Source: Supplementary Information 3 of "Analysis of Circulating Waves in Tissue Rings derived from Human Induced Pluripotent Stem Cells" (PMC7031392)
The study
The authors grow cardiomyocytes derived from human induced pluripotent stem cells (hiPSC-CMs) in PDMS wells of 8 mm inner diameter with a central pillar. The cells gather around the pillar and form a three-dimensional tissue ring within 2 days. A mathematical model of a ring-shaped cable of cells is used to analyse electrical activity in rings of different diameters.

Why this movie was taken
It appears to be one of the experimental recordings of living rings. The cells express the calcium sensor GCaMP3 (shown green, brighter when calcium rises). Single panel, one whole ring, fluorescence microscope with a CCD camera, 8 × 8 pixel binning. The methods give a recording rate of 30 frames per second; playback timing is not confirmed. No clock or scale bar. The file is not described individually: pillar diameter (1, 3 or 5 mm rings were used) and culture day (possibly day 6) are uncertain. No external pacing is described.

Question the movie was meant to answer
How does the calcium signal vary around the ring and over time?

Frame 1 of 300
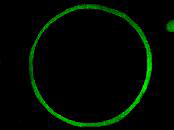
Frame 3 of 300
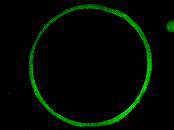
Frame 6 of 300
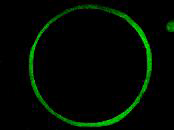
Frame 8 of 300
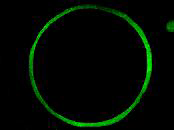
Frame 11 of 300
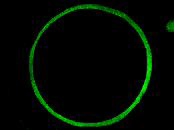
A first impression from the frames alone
Three same-direction waves circulate in one tissue loop and none is lost. The frames show three GCaMP3 crests running clockwise, separated by recovering tissue. The pattern repeats about every 10 frames to the end, with no collision, block or merging. A single front can be followed through repeated laps, so re-entry is by far the best explanation; a focal source would normally send out two opposing fronts. The background predicts neither the number of waves nor their stability. In excitable-ring theory the wave number is conserved unless a wave blocks or a new one is triggered. Here the ring probably settled into one of several possible states, fixed by an initiation that was not recorded.

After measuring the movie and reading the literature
Three calcium waves circle one heart-tissue ring
In one ring of lab-grown human heart cells, three calcium waves follow each other clockwise through all 300 frames without any being lost, a behaviour the source paper itself plots.

The decisive tests are missing: nobody cut or paced this ring, and the start of its waves was not filmed. What follows is therefore strong evidence for re-entry, not proof, from one ring.

The observation is right. Three calcium crests are present in 300 of 300 frames and all move clockwise. Every site peaks each 9.97 frames, about 3 beats per second at the stated camera rate. A front needs about 30 frames per lap, so each makes about ten laps. Period is steady, and I found no splice, duplication or important saturation.

To test the cause I built artificial rings from the movie's own waveform. A source sending two opposed fronts reversed the phase at 90 of 180 sites; the real ring has 0 of 180. A source beside a one-way block is harder to exclude: it gives the same count and winding. It betrays itself by a phase jump, 42 to 151 degrees at lags of 2.6, 2.75, 2.9 and 3.25 cycles, while the real ring's largest is 21. Such a source remains possible only if its delay happens to lie within about 0.05 cycle of three whole cycles. The real jump is larger than the 11 degrees of a uniform artificial re-entry, which fits uneven conduction but leaves that narrow gap open. The companion paper's rings without circulating waves beat at 0.21 Hz, far too slowly.

Circulating waves appear in the other 2 of 2 movies, with one and two waves, both counter-clockwise. Three waves appear in neither. Movie 1 has 11 of 180 locally reversed steps, a minor contrary result in a small, thick ring.

The source paper reports all this. Fig. 2a shows three clockwise waves in a 5 mm ring on day 6, and one and two in smaller rings; size ratio, number and direction match the movies. The text and Figs. 2-4 deal with how many waves a ring can hold, alternative stable numbers and wave loss. Figs. 5-7 are speed simulations. The companion counts three-wave rings, 2% of 204, and models how random starts select a number. That the first reader's ring settled into one of several states is thus plausible from published work but untested in this movie.

What is left is small: local speed varies about two-fold in a reproducible pattern, slower where the ring looks wider, without loss of a wave. It is one ring, with no cause tested.

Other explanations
1) Focal pacemaker beside a one-way block (about 3%): not excluded by count or winding. Synthetic versions with a total lag of 2.6, 2.75, 2.9 or 3.25 cycles show jumps of 151, 95, 42 and 83 degrees, all above the measured 21; 2.95 gives 27 and 3.05 gives 11. So it survives only if the lag is within roughly 0.05 cycle of a whole number, about 1 chance in 10 for a random lag, and a similar match would be needed in the other two rings (largest steps 7 and 17 degrees). Also against: 3 Hz is far above the 0.21 Hz spontaneous rate in the companion paper. 2) Two-sided focal source (below 0.5%): predicts about half the sites reversed; 0 of 180 are. 3) Aliasing or playback artefact (below 1%): about 10 samples per cycle; an unconfirmed frame rate affects Hz and cm/s, not count or direction. 4) Looped or duplicated video (below 0.5%): no duplicate consecutive frames, and the neighbouring clump flashes once at frames 160-180.

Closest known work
Nearest: PMC7031392 (source, opened, full text): the same state, and most likely the same ring, in Fig. 2a; left as new: only the frame-by-frame numbers. PMC7070090 (companion, opened in part): same rings, 0-3 spontaneous re-entrant waves, three waves in 2% of 204 at day 6 and none of 186 at day 14, number selected from random phases in the model, waves for >89 days; differs in focusing on maturation and mainly 3 mm rings. PMC8226329 (opened in part): two waves in one circuit in a patient, with earlier experimental double-wave re-entry; differs in tissue, number and initiation. PMC10604593 (opened in part): review of re-entry models; no matching ring in the passages read.

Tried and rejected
My first report called the integer winding a signature of re-entry; the synthetic controls show focal-plus-block gives the same integer, so the argument now rests on absent phase jumps. Permuted angles gave scattered windings, 44 of 500 equal to -3. In movie 1, 11 of 180 sites have a reversed 10-degree step, against strict one-way travel there; that ring is small (radius 14 px) and thick and the reversals are possibly centring or noise, untested. No lap-to-lap difference between the three fronts (9.956, 9.967, 9.975 frames) and no period drift. I first thought geometry might explain uneven speed; tracing the centreline did not remove it.

